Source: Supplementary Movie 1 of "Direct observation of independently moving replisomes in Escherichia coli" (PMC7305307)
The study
The authors use live fluorescence microscopy of E. coli with altered cell shape to ask where the replication machinery sits while the chromosome is copied, and what affects the separation of the copies. They use a temperature-sensitive dnaC strain (dnaCts, K12 AB1157 background): above 40 °C DnaC, needed to load the helicase at the origin, is inactive, so cells cannot start a new round of replication but can finish rounds already under way.

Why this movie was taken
It is part of the basic description of the dnaCts cells at about 40 °C, before replication is restarted. Cells lie under a flat agarose pad of M9 minimal medium. Grey is the transmitted-light (phase-contrast) image showing cell outlines; yellow is most likely HU-mYPet, a DNA-binding protein label that marks the nucleoid (the movie itself does not name the channel). Single panel, 19 frames; no clock is printed and the frame interval is not stated. Scale bar 10 µm.

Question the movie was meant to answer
What happens to the cells and their labelled DNA over time while new rounds of replication are blocked?

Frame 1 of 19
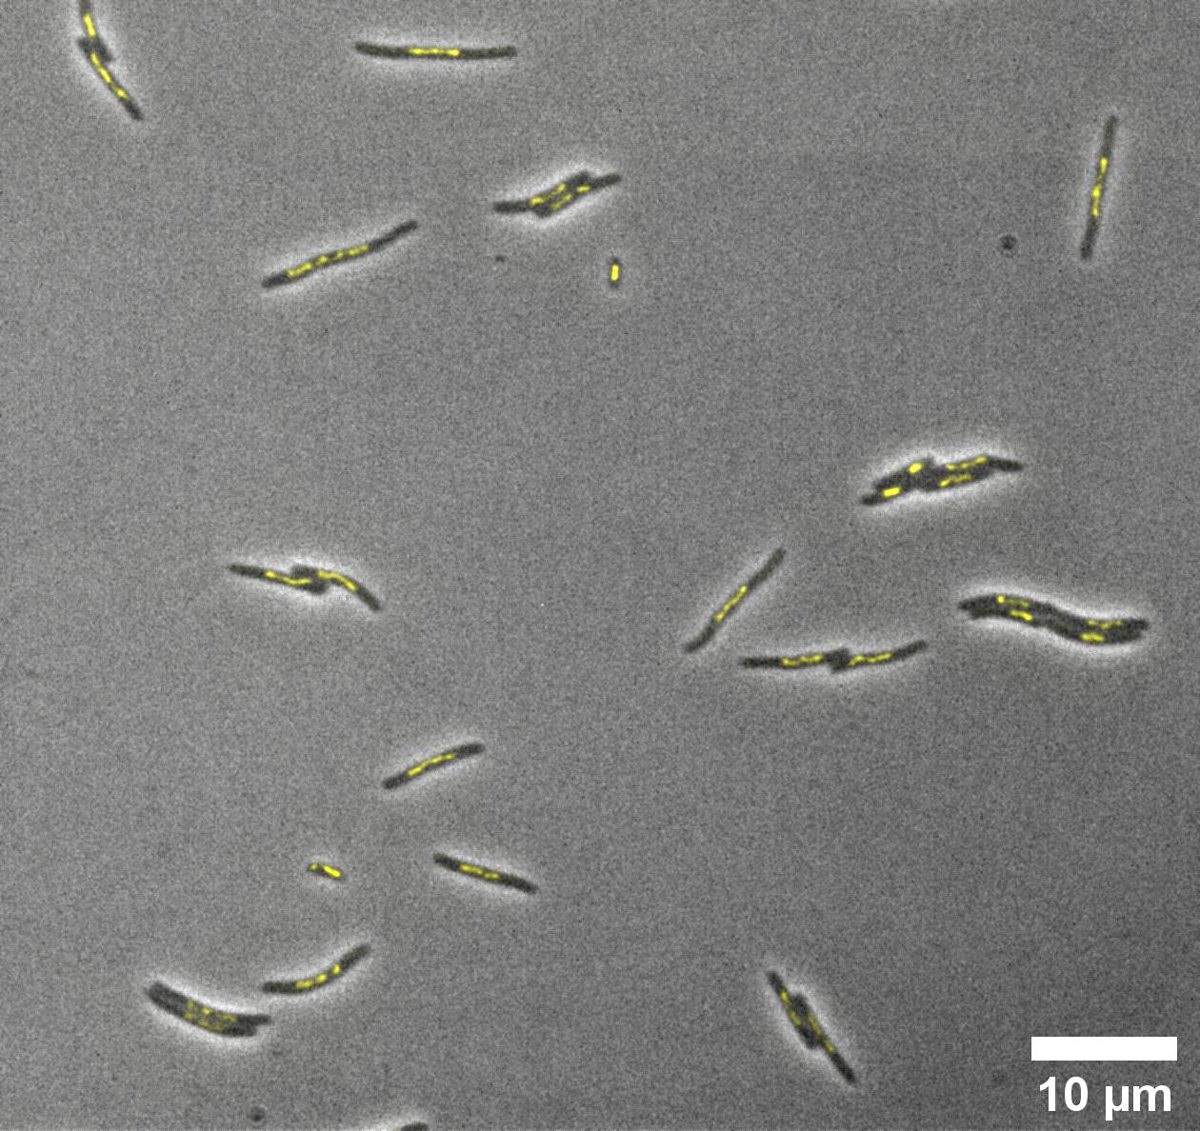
These are dnaCts *E. coli* rods, each carrying its chromosome as a nucleoid that HU-mYPet most likely reports here. Normally DnaA opens the origin, DnaC loads the DnaB helicase, two forks copy the circle, and the sister chromosomes separate before FtsZ divides the cell between them. At about 40 °C DnaC fails, so forks already running can finish but no new ones start. Wall synthesis and growth do not depend on DnaC, so the experiment asks what one uncopied chromosome does inside a cell that keeps enlarging.

The block already appears well established: many rods are roughly 7–11 µm long, well beyond the few micrometres typical of this species in minimal medium, yet most hold a single nucleoid near mid-cell, flanked by long DNA-free ends. The nucleoid is a thin, beaded filament a few micrometres long, so it has not spread to fill the cell. Several cells lie paired or in small clusters, probably sisters from recent divisions. Two tiny cells about 2 µm long, and two members of one cluster, carry compact, bright nucleoids; the tiny ones may be non-growing. Nucleoid shape alone cannot prove that each cell has exactly one fully replicated chromosome.

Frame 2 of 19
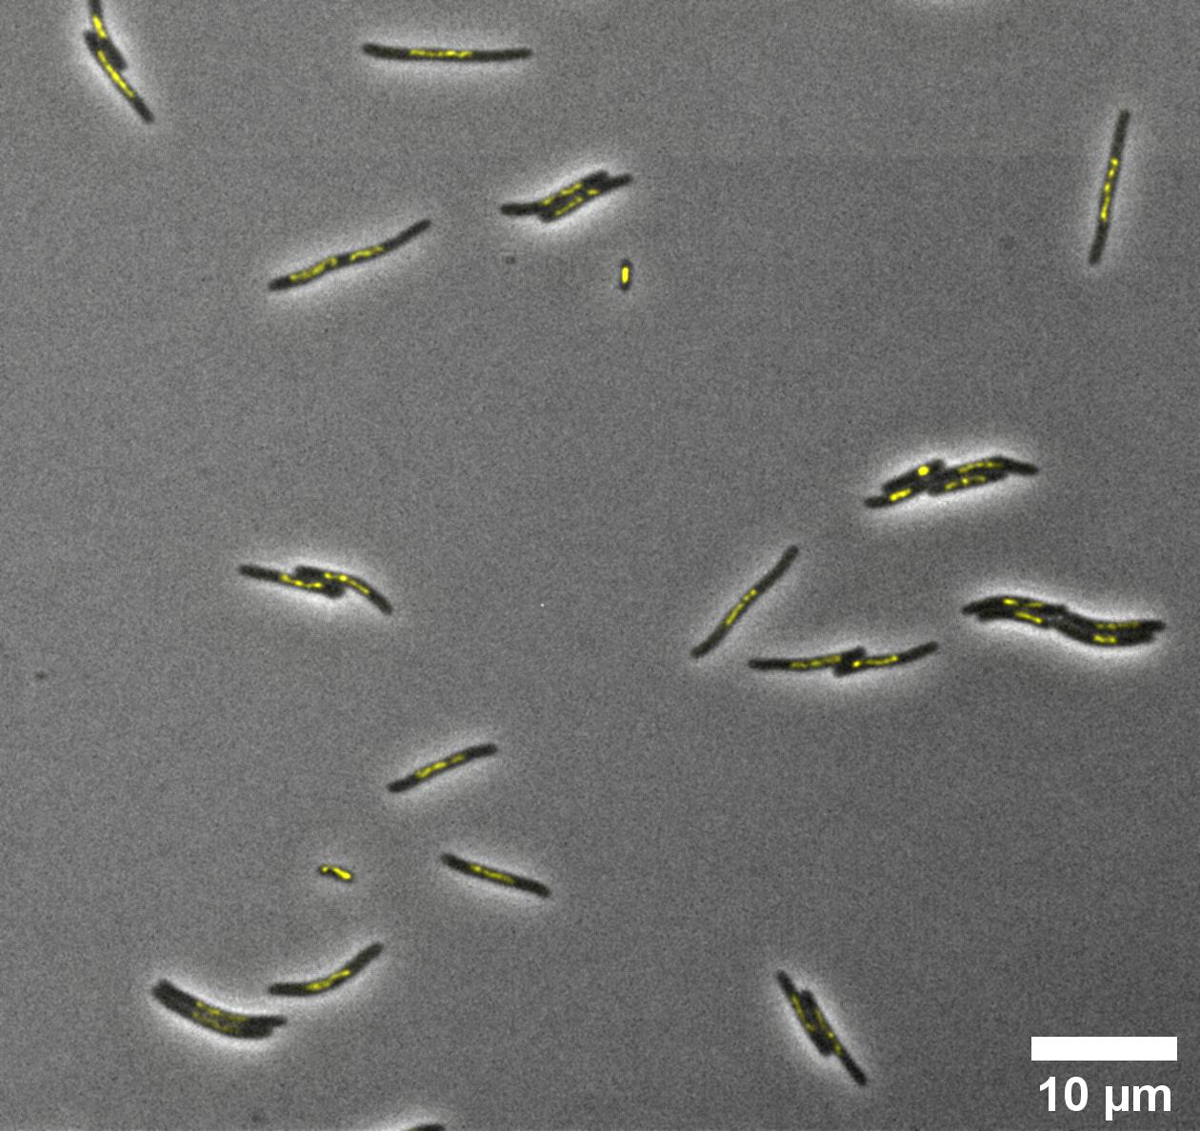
The rods keep elongating, as expected if only initiation is blocked, because wall synthesis does not need DnaC. Isolated cells gain roughly 5–8% in length over this one interval, with no clear new division. If growth is exponential at about 5–6% per frame, length would double in about 13 frames, so envelope synthesis is plainly still active. The two tiny cells do not measurably lengthen, which supports the earlier guess that they are not growing.

Nucleoids stay near mid-cell. Across the isolated rods they lengthen by about half as much as the cells, so the DNA-free ends also grow, although one interval is too short to rank individual cells. Their bright HU-mYPet beads change position and brightness between frames, most likely because the flexible chromosome is rearranging its dense regions; this is not evidence of replication. In one long rod, two nucleoid lobes are now more distinctly separated. They could be two sister chromosomes from a round finished before the block, or one chromosome transiently thinned in the middle; later frames should distinguish these.

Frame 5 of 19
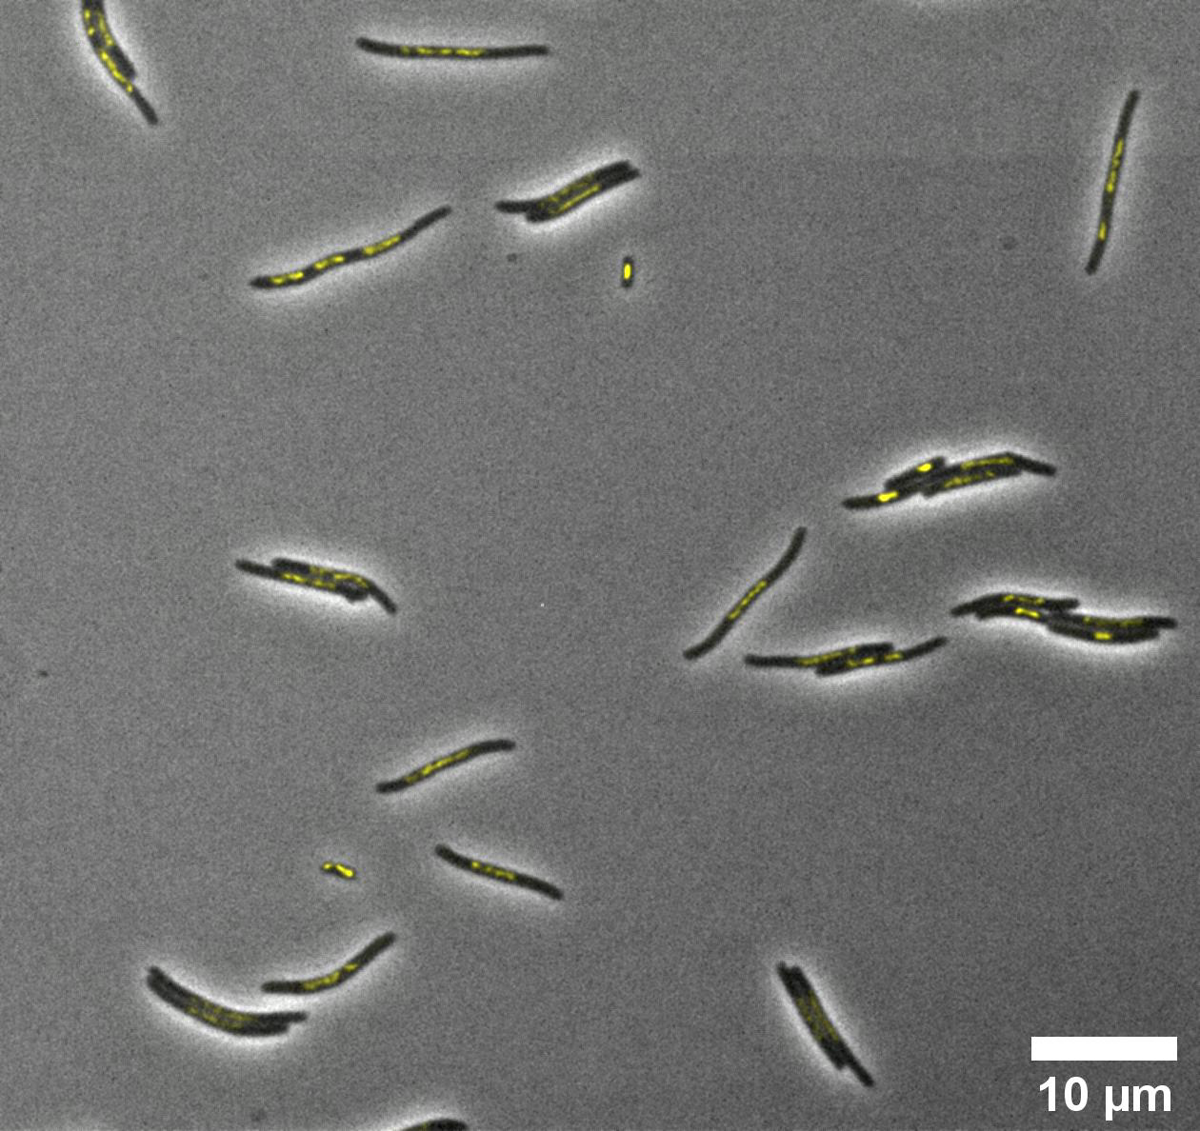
Envelope growth continues strongly even though the block is probably sensed: in other work, dnaC2 cells at restrictive temperature switch on SOS genes (PMC2500167). Isolated rods gain roughly 13–28% in length over three frames, with no clear division; the longest now reaches about 15 µm. Sister cells slide past each other as new wall lengthens their cylinders, increasing their overlap. The two tiny cells still do not grow.

The nucleoids respond unevenly. In one rod, the nucleoid stays near 3.5 µm while the cell adds about 1.6 µm, so the added length is DNA-free. In others it stretches, perhaps because a flexible chromosome relaxes as the cell lengthens, which requires no new DNA.

The long two-lobed rod behaves differently. Its gap has persisted, its DNA now forms about three separate masses, and its summed HU-mYPet signal rises by about half while that of the steady nucleoid is flat. This makes passing thinning unlikely and fits sister chromosomes, perhaps with copying still in progress, though HU is not a calibrated DNA measure. Another rod now has a separate HU-mYPet mass toward one end, which could be a stretched part of the same chromosome.

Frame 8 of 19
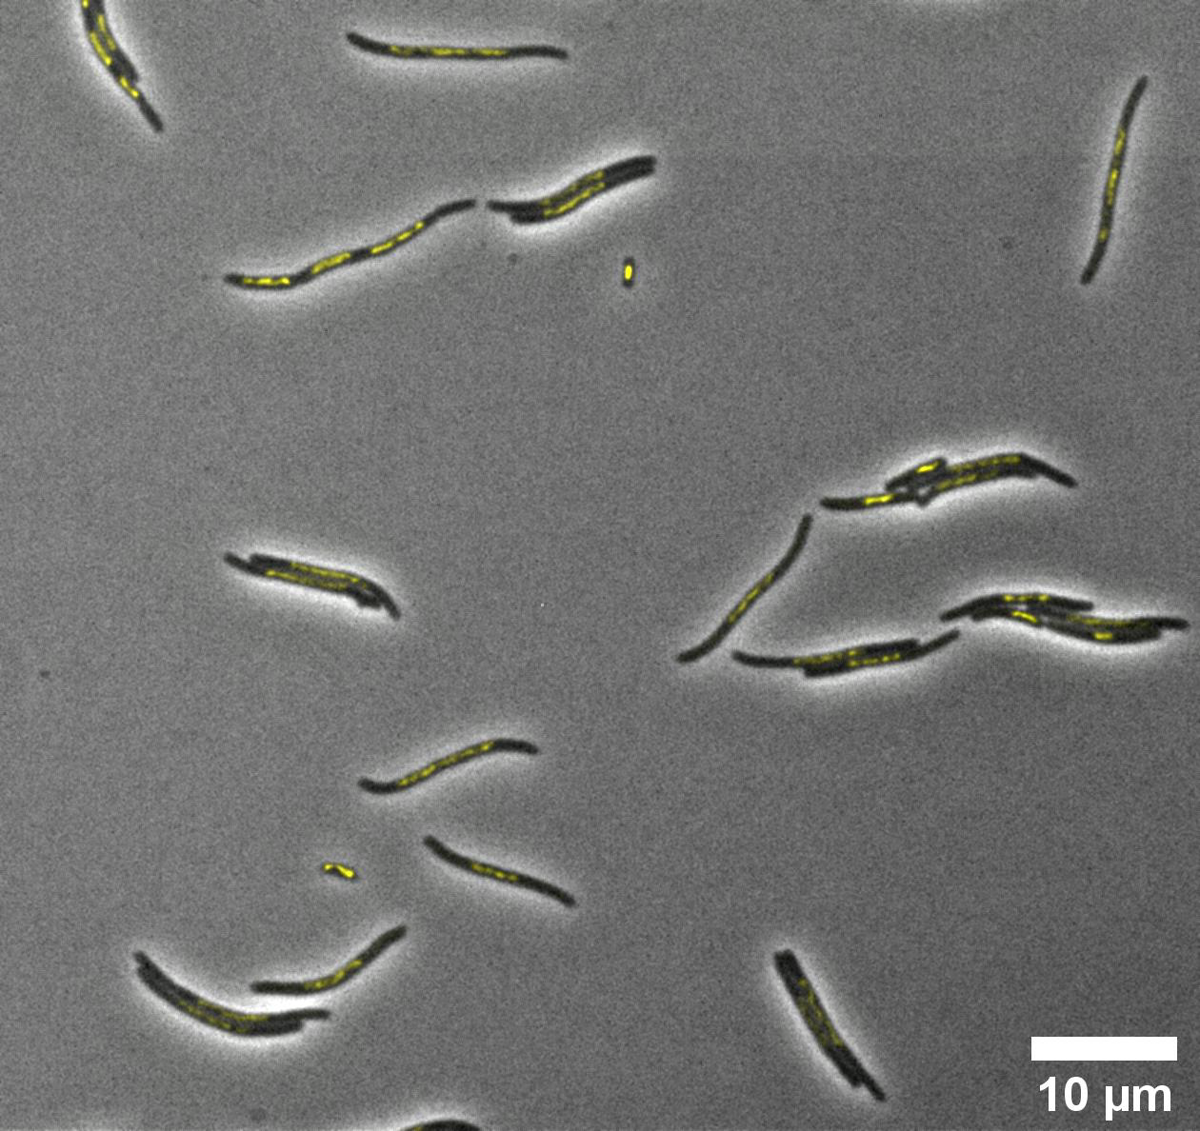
The cells are becoming filaments: they keep building envelope but show no clear division. Isolated rods gain another 12–28% in length, and the longest reaches about 18 µm. In other work, SlmA bound to the nucleoid blocks FtsZ-ring assembly near the DNA (PMC7468209), and dnaC2 cells raise expression of sulA, whose product inhibits FtsZ (PMC2500167). Either could delay division here; neither is labelled.

In two clustered cells, the compact, bright nucleoids loosen into longer, thinner bodies as their cells grow, probably by relaxation. In another rod, the nucleoid stays near 3.5 µm while the cell adds about 2 µm, so loosening varies between cells.

Other cells gain nucleoid material. In the long multi-lobed rod the HU-mYPet masses move farther apart and their summed signal is now about twice that of frame 2, ahead of the 1.5-fold gain in length. The fastest isolated rod adds about 28% in length, its nucleoid stretches from 5 to over 7 µm, and its signal rises by about 30%. Replication finishing, or escaping the block, would explain this; extra HU per DNA is the alternative. The other rod's end mass is now dimmer and closer to the main nucleoid, suggesting one stretched chromosome. The tiny cells remain unchanged.

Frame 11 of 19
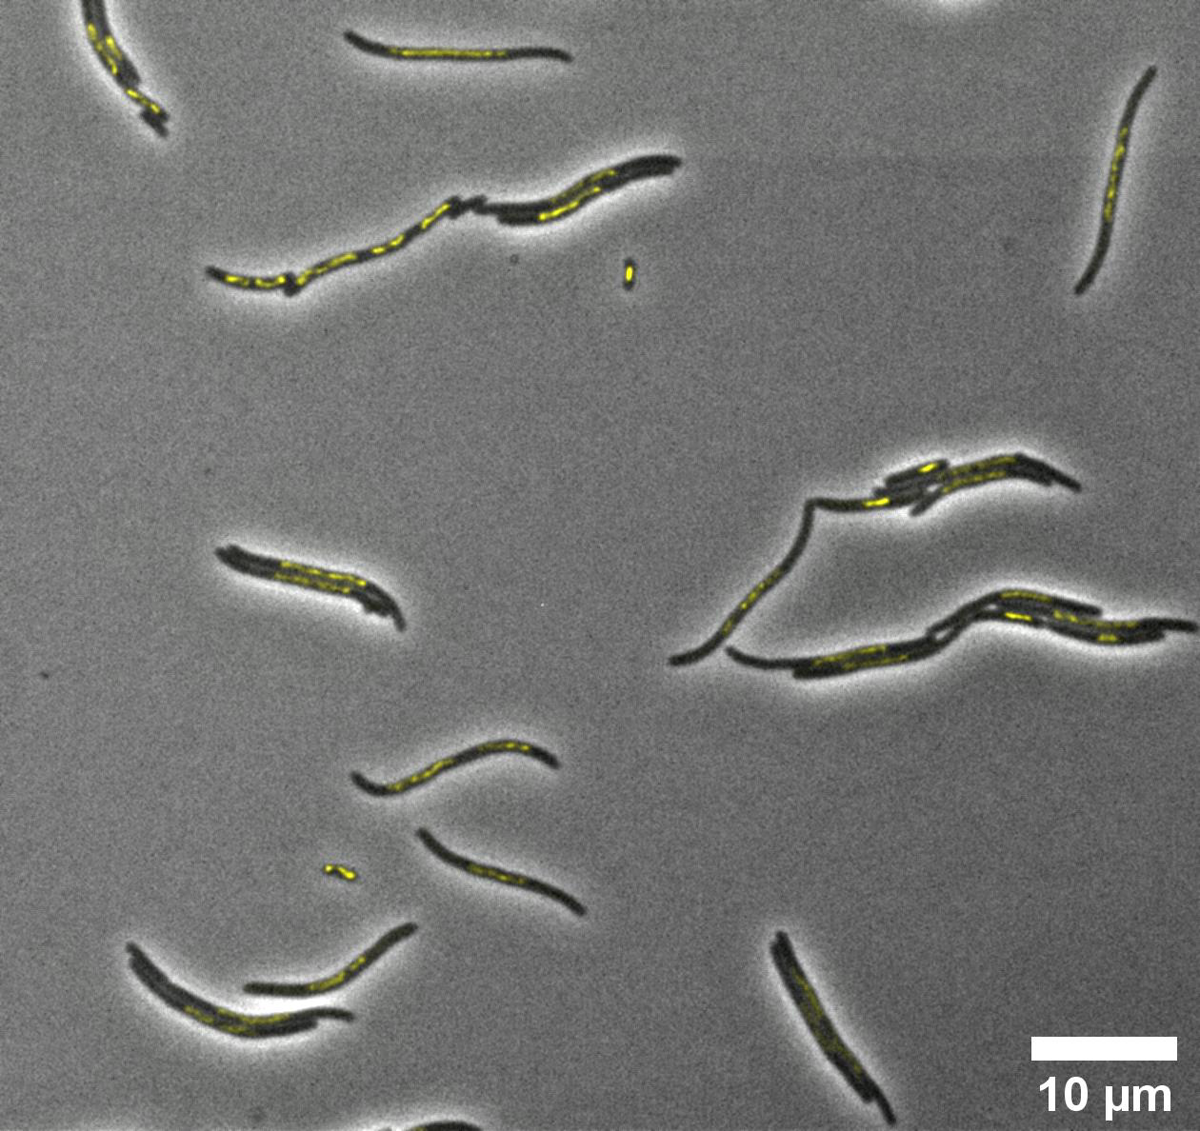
Some filaments are now dividing. The rod with several nucleoid masses has split in at least two places: first near one end, cutting off a short piece about 2–3 µm long with no visible HU-mYPet, then in the gap between nucleoid masses. At both sites the new ends have slipped sideways past each other. A filament at the field's edge also sheds a short DNA-free end. In the cluster nearest the bent tiny cell, a step about 4 µm from one end marks what is probably another DNA-free piece cut off.

Division machinery therefore remains usable. All the cuts fall in DNA-poor cytoplasm, as expected if nucleoid occlusion keeps FtsZ off the chromosome and Min allows rings only away from the extreme poles; neither is labelled. The cut between masses, leaving DNA on both sides, strengthens the case for separate sister chromosomes.

Most measurable isolated rods gain about 12–20%, but one gains only about 4% and has nearly stopped lengthening. Several nucleoids stay central. In the fastest-growing rod, the nucleoid extends from about 7 to 10 µm, outpacing its cell, and has resolved into two masses nearly 2 µm apart, which favours sisters separating over simple stretching.

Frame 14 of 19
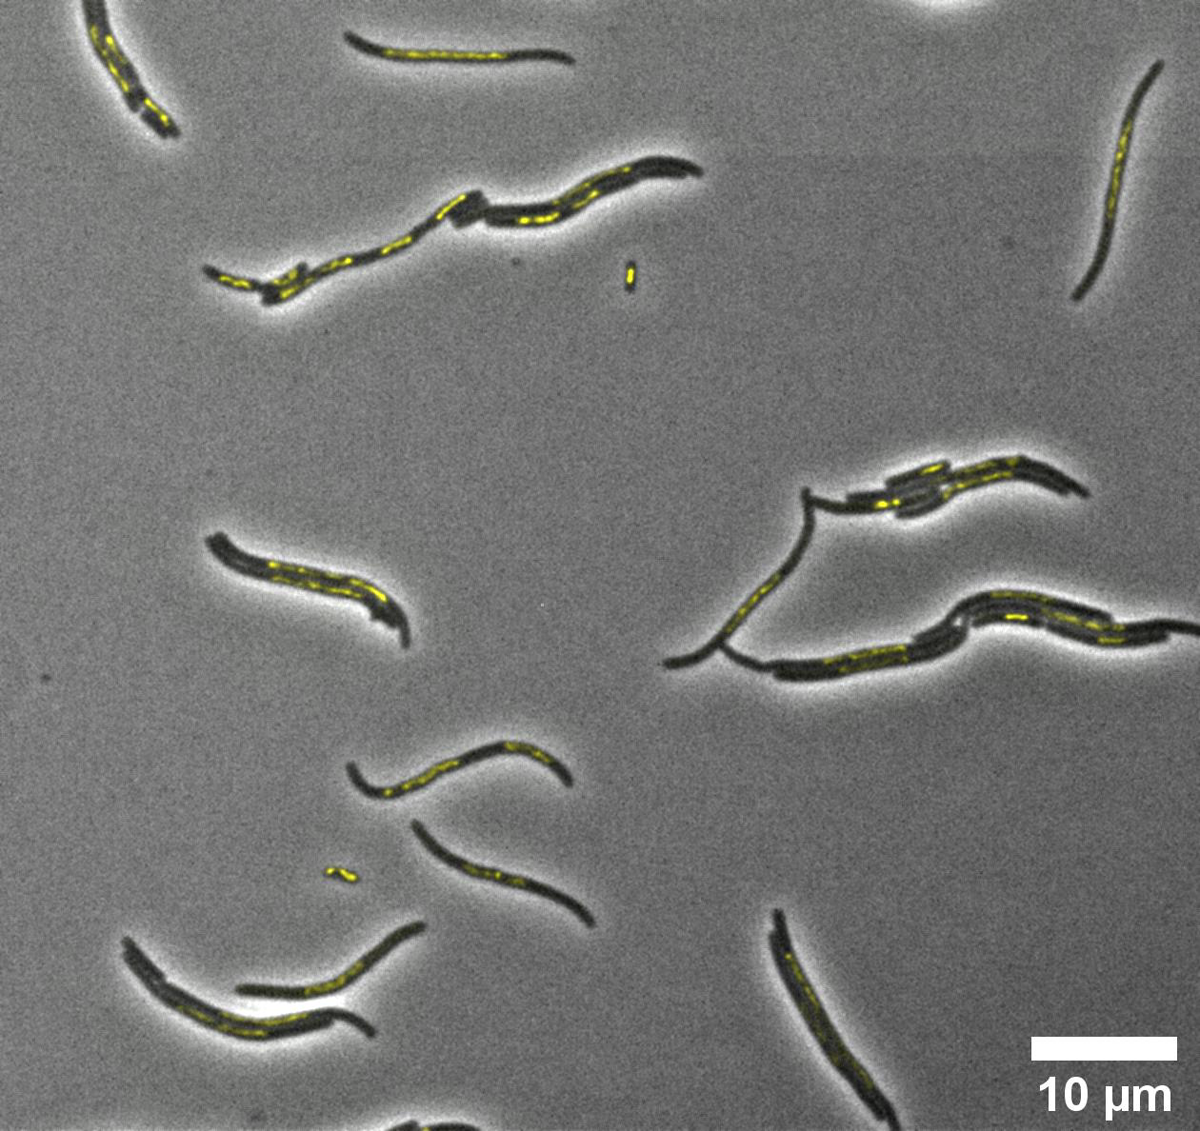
Several cells are separating chromosome copies while most single-nucleoid filaments simply lengthen. In the fastest-growing rod the gap between two HU-mYPet masses widens progressively from about 2 to 3 µm, and the summed signal has doubled since frame 1. In the multi-nucleoid filament, one daughter's nucleoid now also forms two clear masses. This favours sister chromosomes over one stretched chromosome. The copying may have been running when the block began, or may have escaped it: in other work, dnaC2 cells at restrictive temperature include a sizeable multi-nucleoid fraction because the block leaks (PMC11666246). DNA content is unmeasured.

The filament at the field's edge appears to have cut off a short, HU-mYPet-containing piece, so division continues between DNA masses. The two daughters of the multi-nucleoid filament grow past one another, increasing their overlap to roughly 3 µm; the DNA-free piece shows no clear growth.

Isolated rods gain about 7–16%, but one gains only about 1%. Single-nucleoid rods still growing add length at a roughly constant or falling absolute rate, so their relative rate declines. In other work, replication-arrested cells grow this way because genome dilution limits transcription (PMC11666246). The stalled rod may have another cause, because its HU-mYPet signal is rising.

